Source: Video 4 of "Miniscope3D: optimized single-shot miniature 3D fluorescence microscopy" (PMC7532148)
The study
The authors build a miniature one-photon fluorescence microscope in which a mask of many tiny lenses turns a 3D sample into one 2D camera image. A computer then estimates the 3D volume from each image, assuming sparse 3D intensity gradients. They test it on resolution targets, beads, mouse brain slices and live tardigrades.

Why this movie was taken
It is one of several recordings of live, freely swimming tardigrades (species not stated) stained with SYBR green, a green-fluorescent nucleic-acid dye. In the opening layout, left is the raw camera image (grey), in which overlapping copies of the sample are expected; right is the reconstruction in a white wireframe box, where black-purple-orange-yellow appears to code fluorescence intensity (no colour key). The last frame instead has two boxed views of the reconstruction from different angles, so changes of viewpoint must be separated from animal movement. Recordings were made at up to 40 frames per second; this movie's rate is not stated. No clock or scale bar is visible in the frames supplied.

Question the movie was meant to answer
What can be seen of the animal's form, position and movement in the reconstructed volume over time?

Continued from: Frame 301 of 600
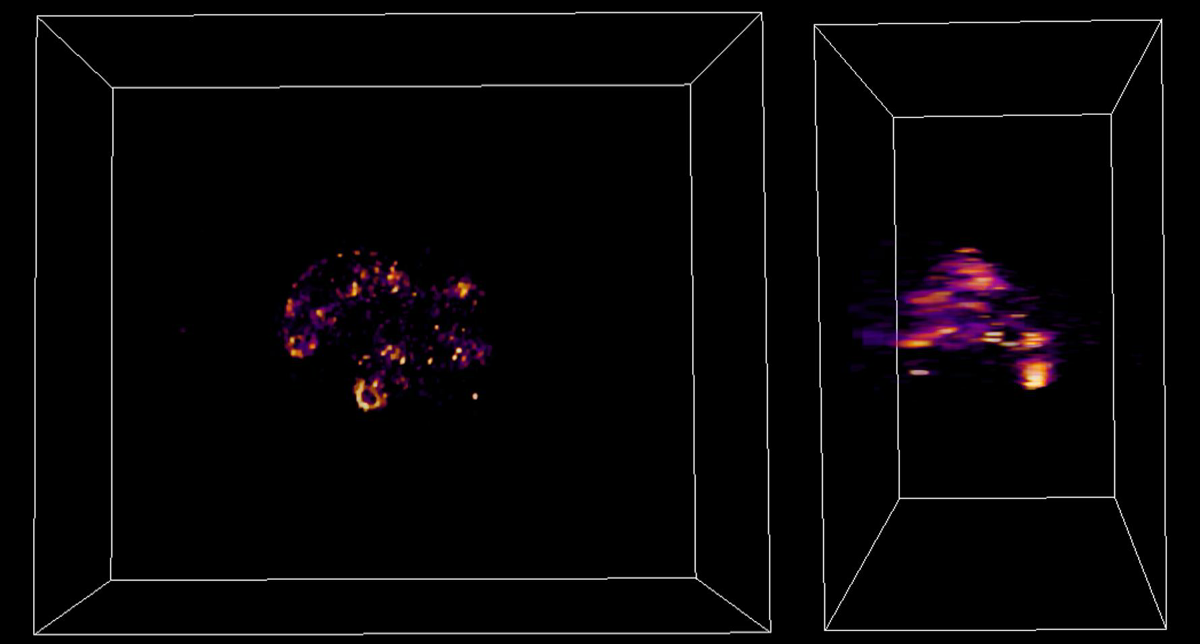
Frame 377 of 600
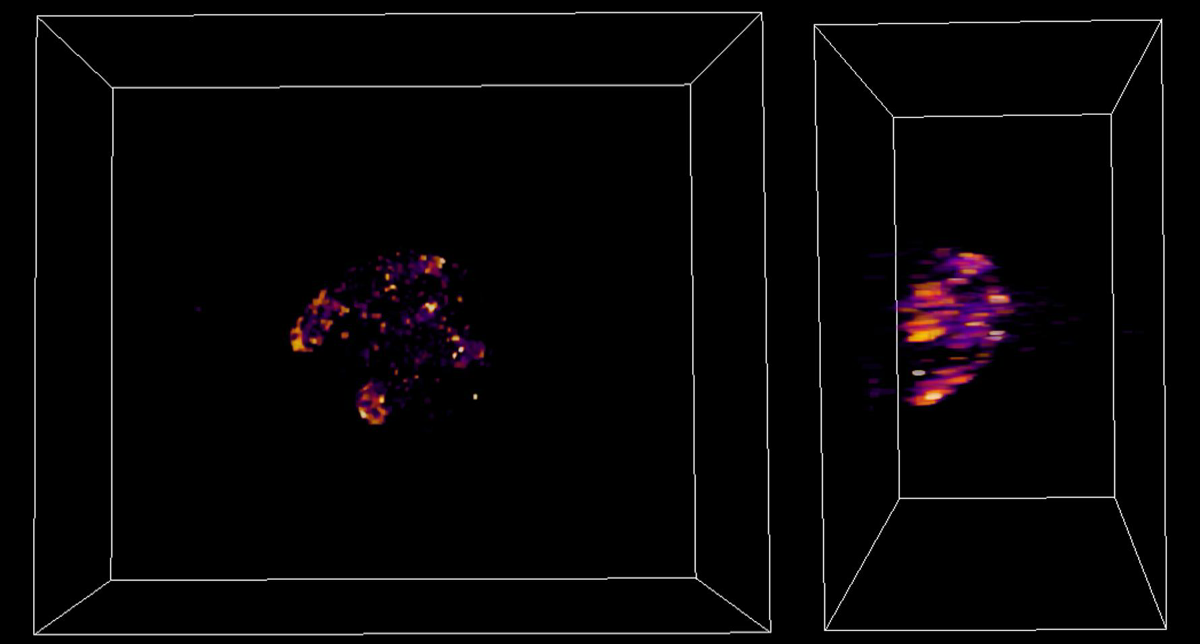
The tardigrade swings its small lobe a long way through depth, from the far side of the body to about the level of the arc's tip. In the side view nearly all of this happens by about frame 320, fastest from frame 311; the lobe then backs off a little and settles near the arc tip's depth by about frame 352. The timing matches the opening sequence, supporting a replay, and adds depth to my first account. The outward reach and first pull back were real but came with this depth swing. The later draw toward the arc's tip, and the snap back out at frames 337–339, were mainly sideways movements at nearly constant depth.

The arc narrows and its flank rearranges, but its tip keeps nearly the same depth, so a twist or bend of one part suits better than a whole-body roll. Oblique or unequally shortening muscles probably swing the lobe against body-fluid pressure.

The lobe's ring persists until about frame 318 and fills in as the depth swing ends, so that appearance depends on orientation. The isolated spot stays fixed in depth too, favouring debris. A bright pair in the scattered region also holds still, perhaps at a gripping site, though debris is possible there as well.

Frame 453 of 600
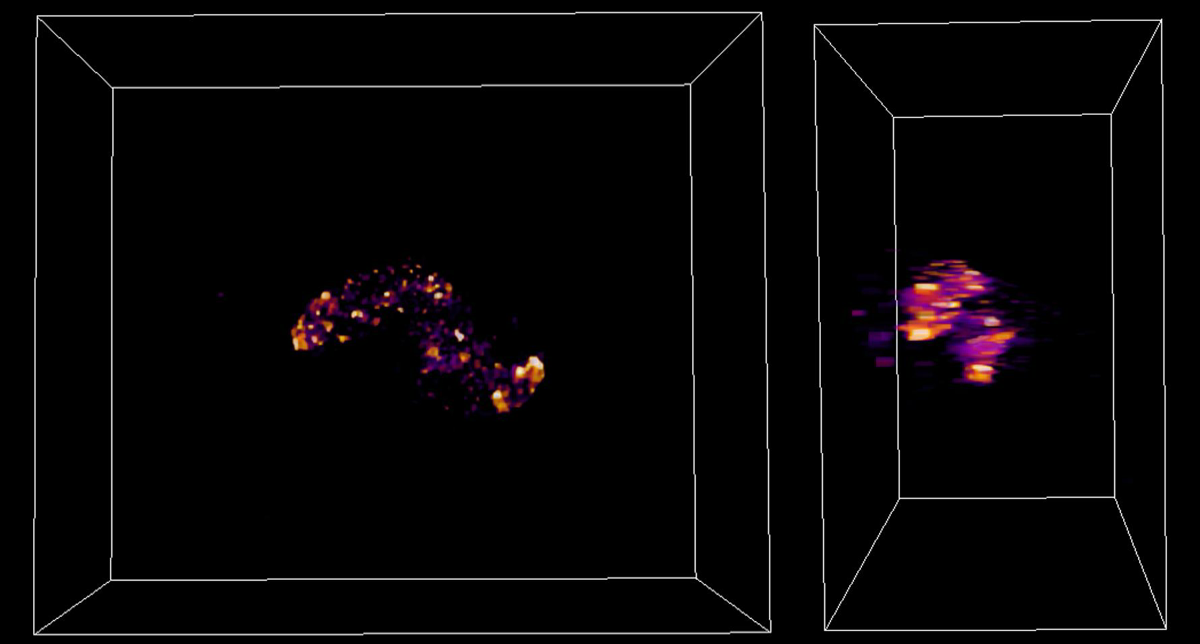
The tardigrade uncurls its mobile end in three dimensions, first through depth and then sideways. After holding still to frame 390, it swings the small lobe outward and away from the arc tip's depth by frame 402. The lobe then keeps nearly that depth as it moves on outward and curls upward, mostly after frame 420. Different muscle groups probably dominate in turn, oblique or unequally shortening ones first, then those inside the new bend, while fluid pressure keeps the wall taut. The arc's tip hardly moves in either view, so the resulting S has ends at different depths.

The timing again fits a replay. It corrects one point: the lobe crosses the isolated spot's former position only in projection, at a different depth, so that crossing says nothing about anchoring. In the side view the spot dims from about frame 403, flickers and is gone by about frame 429, although the lobe does not overlap it there. Its loss remains unexplained: debris could have drifted away, or the reconstruction could have lost a weak source.

The bright pair, now one compact spot, barely moves until frame 428, then rises slightly with the lobe. That suggests stained tissue near the pivot rather than fixed debris.

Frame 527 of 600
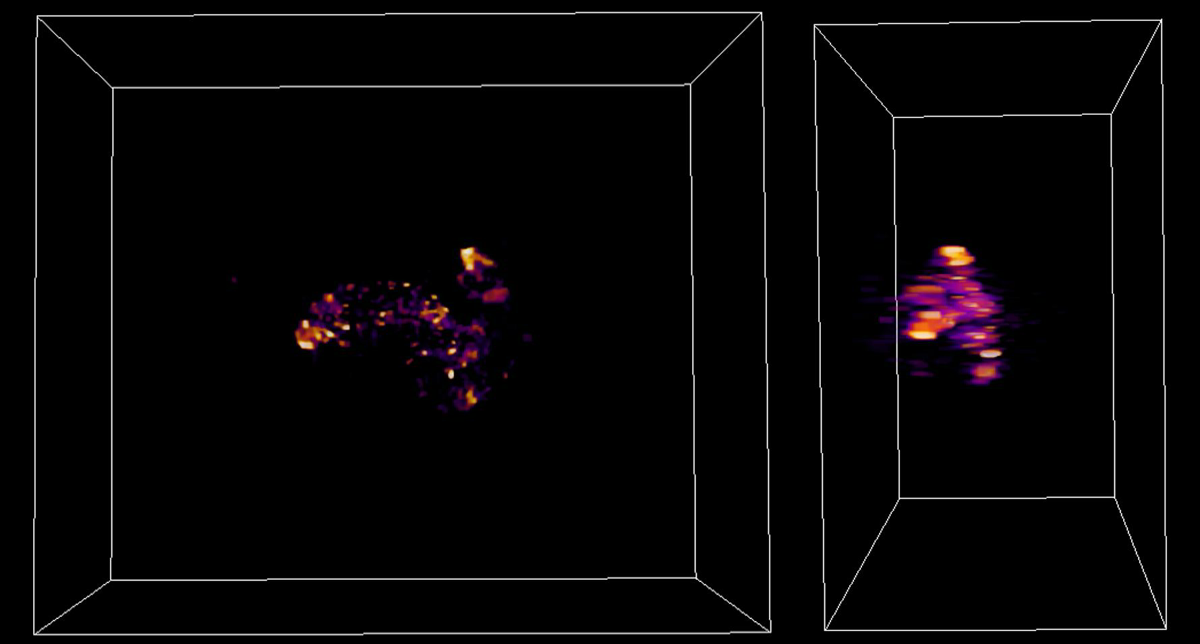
The tardigrade deepens its reverse bend in two stages: first it curls its mobile end upward, then tips that end toward the arc and through depth. Most of the rise comes between frames 465 and 490, in quick steps near frames 472 and 487 with a near-hold between them. The end stays at nearly the same depth, behind the arc's tip in the side view. After a slow creep to about frame 515, the end swings quickly over the body from frame 520 to frame 527, and in the side view its brightest patch shifts toward the arc tip's depth. Muscles on the inside of the bend probably drive the curl, with obliquely pulling or unevenly shortening ones adding the final tilt.

This supports tilting as one cause of the weak link seen at frame 227, the likely original of this moment, though blur may add to it.

The projection holds its place and depth until frame 515, then shifts slightly outward as the mobile end tips over, as expected of tissue across a pivot. The arc's tip shifts only slightly in either view, although its flank sinks, so that half is braced but flexible.

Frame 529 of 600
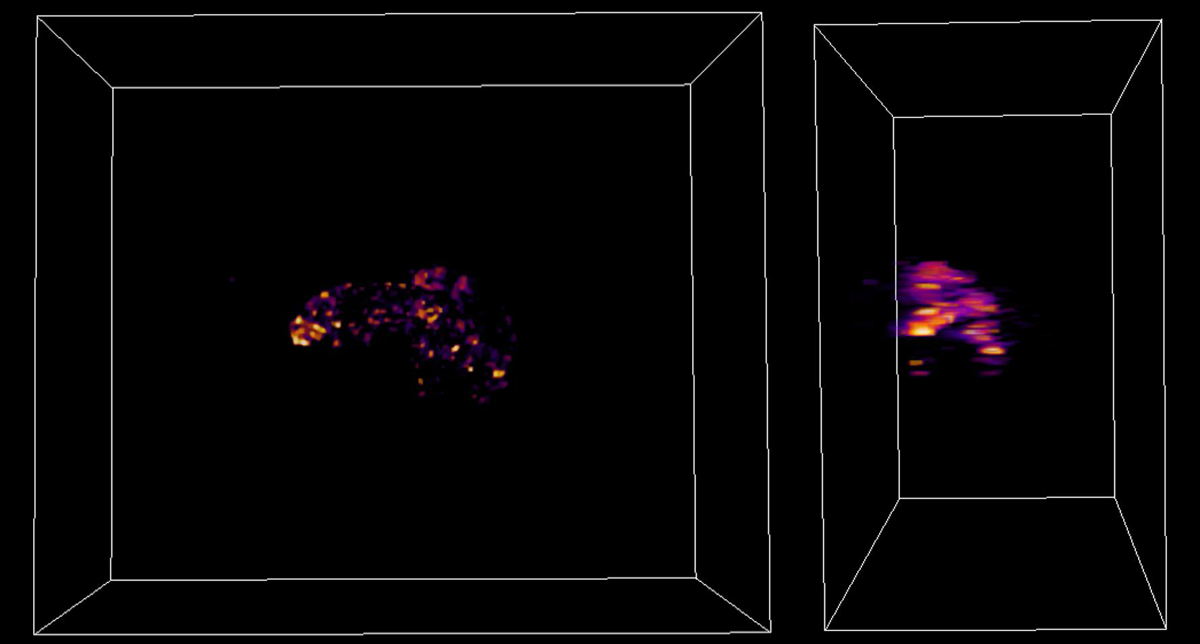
The tardigrade snaps its mobile end over toward the arc in a combined sideways and depth movement. In the side view this end reaches nearly the arc tip's depth by frame 528, then holds there while the flatter view shows it continuing toward the arc. The projection swings outward and upward throughout but stays deep on the far side. This half therefore probably twists as well as pivots, most simply through oblique or unequally shortening muscles pulling against body-fluid pressure.

The posture matches the sequence ending at frame 229, and confirms the depth tilt suggested there. Both moving parts again dim at frame 528 while the arc stays bright, so blur contributes too. By frame 529 the projection has sharpened, but the reoriented end remains weaker, with a loosely ring-like outer patch.

A small spot near the arc tip's depth, beside the projection in the flatter view, hardly moves between frames 528 and 529. It may be tissue on the body's other flank, perhaps a leg. The arc's tip recoils slightly outward, as before, so it serves as a yielding base rather than a rigid anchor.

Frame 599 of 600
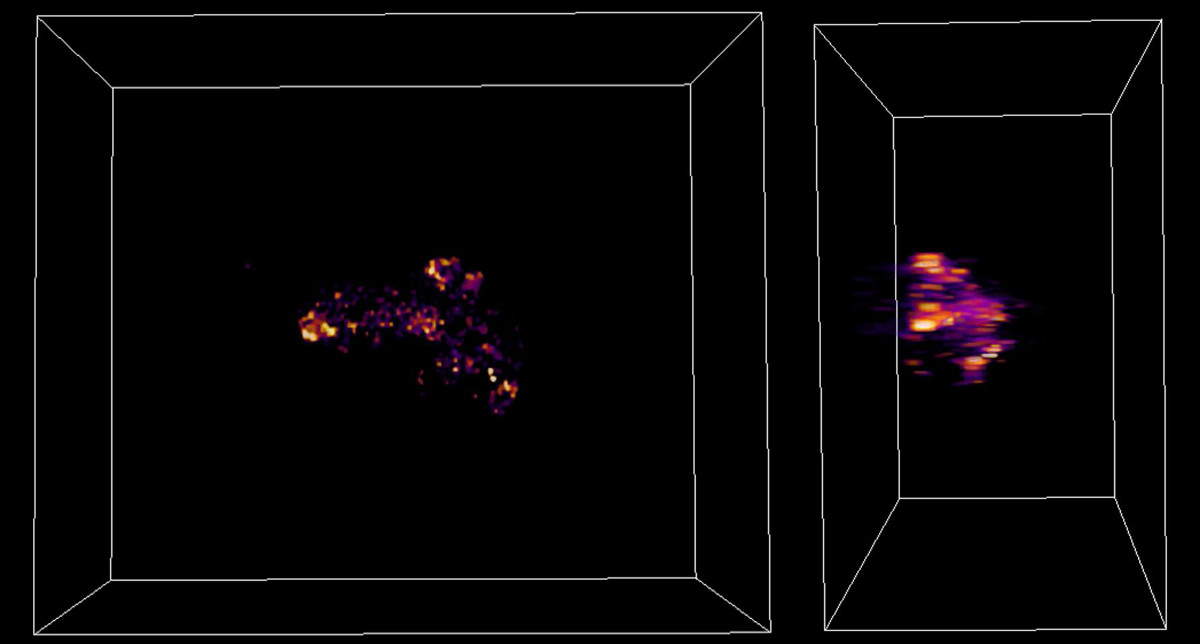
The tardigrade holds its reverse bend but keeps turning the mobile end through depth, then opens the bend. The end looks nearly parked in the flatter view from frames 541 to 576, yet in the side view it has backed away from the arc tip's depth by frame 552, regaining its signal as it does so. It stays there to about frame 569, then returns close to that depth by frame 581 while swinging outward from the arc. The apparent hold before frame 299 therefore hid a small depth turn. Obliquely pulling or unevenly shortening muscles probably drive the depth turns.

The arc's tip drops back from its recoil by about frame 535, then keeps its place until about frame 576 and rises only slightly, while its flank sinks into a narrow band by frame 599. This supports local bending or twisting rather than a whole-body roll.

The projection stays deep. The small spot beside it in the flatter view, near the arc tip's depth, holds its place throughout and dims late; it could be a planted leg or stuck debris. Head and rear remain unidentified.

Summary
A tardigrade has no rigid skeleton. Body-fluid pressure keeps its cuticle taut while single-cell muscles pull on the cuticle to bend the trunk and move the legs. SYBR green marks nuclei, and perhaps other nucleic-acid-rich material, so stained tissue shows posture.

Frames 1–300 show one sequence. Frames 301–600 replay it from two other angles: postures match and the bursts of movement recur 300 frames later. The animal starts in a C (frame 1), swings its small lobe through depth (best seen at frames 301–320), draws it toward the arc's tip and snaps it out again (frames 30–39), then uncurls into an S by frame 171. It deepens the reverse bend in steps, snaps the mobile end toward the arc by frame 229, and partly reopens it by frame 299. The replay shows that the snap includes a depth tilt (frames 527–529) and that the apparent hold hides a small depth turn (frames 529–581).

The arc's tip moves little while its flank bends, but it recoils slightly during the main snap. Uneven or oblique muscle shortening probably drives these movements, but no muscle is visible.

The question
The movie answers the question partly. It clearly shows that the animal is flexible and stays in nearly the same place while changing posture: from C to S (frames 1, 171, 453), then with its mobile end folded toward the arc (frames 229, 529). The paired views add depth: the S has ends at different depths (frame 453), and the mobile end returns close to the arc tip's depth by frame 581.

Form is less certain. Head, rear and individual legs cannot be identified, and single nuclei cannot be followed. Sparse reconstruction, blur during fast swings and poorer depth resolution limit detail. Without a scale bar or frame rate, absolute size and speed cannot be measured.

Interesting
1. The arc's tip moves little while the other half swings, yet it recoils by about 5% of the animal's visible width during the main snap and then drops back (frames 226–235). It could be gripping loosely or simply braced by drag and inertia. I am confident of the small movements, not of a grip. In walking tardigrades the rear legs may serve mainly for grasping (PMC11410187), so a held rear end is one guess. Simultaneous bright-field imaging of the claws, with and without a surface to hold, would test this.

2. The mobile end moves in bursts: quick steps within a few frames (near frames 37–39, 95–98, 171–173, 186–188, 220–222 and 227–229) separated by creeping or near-holds. Different muscle sets or bursts of motor-neuron firing might explain this, and some snaps could be passive recoil. The contrast is clear, its cause a guess. Calcium imaging of muscles during timed 3D recording, in a species where a reporter can be expressed, could separate active pulling from passive recoil.

3. The mobile end shows a ring around a weakly stained centre (frames 1–14, 229, 301–318). It could be cells around a mouth or gut opening, or a leg tip seen end-on. I have low confidence, because it comes and goes with orientation and may partly reflect reconstruction. Confocal imaging of a fixed animal, stained for nuclei and muscle, would identify it.

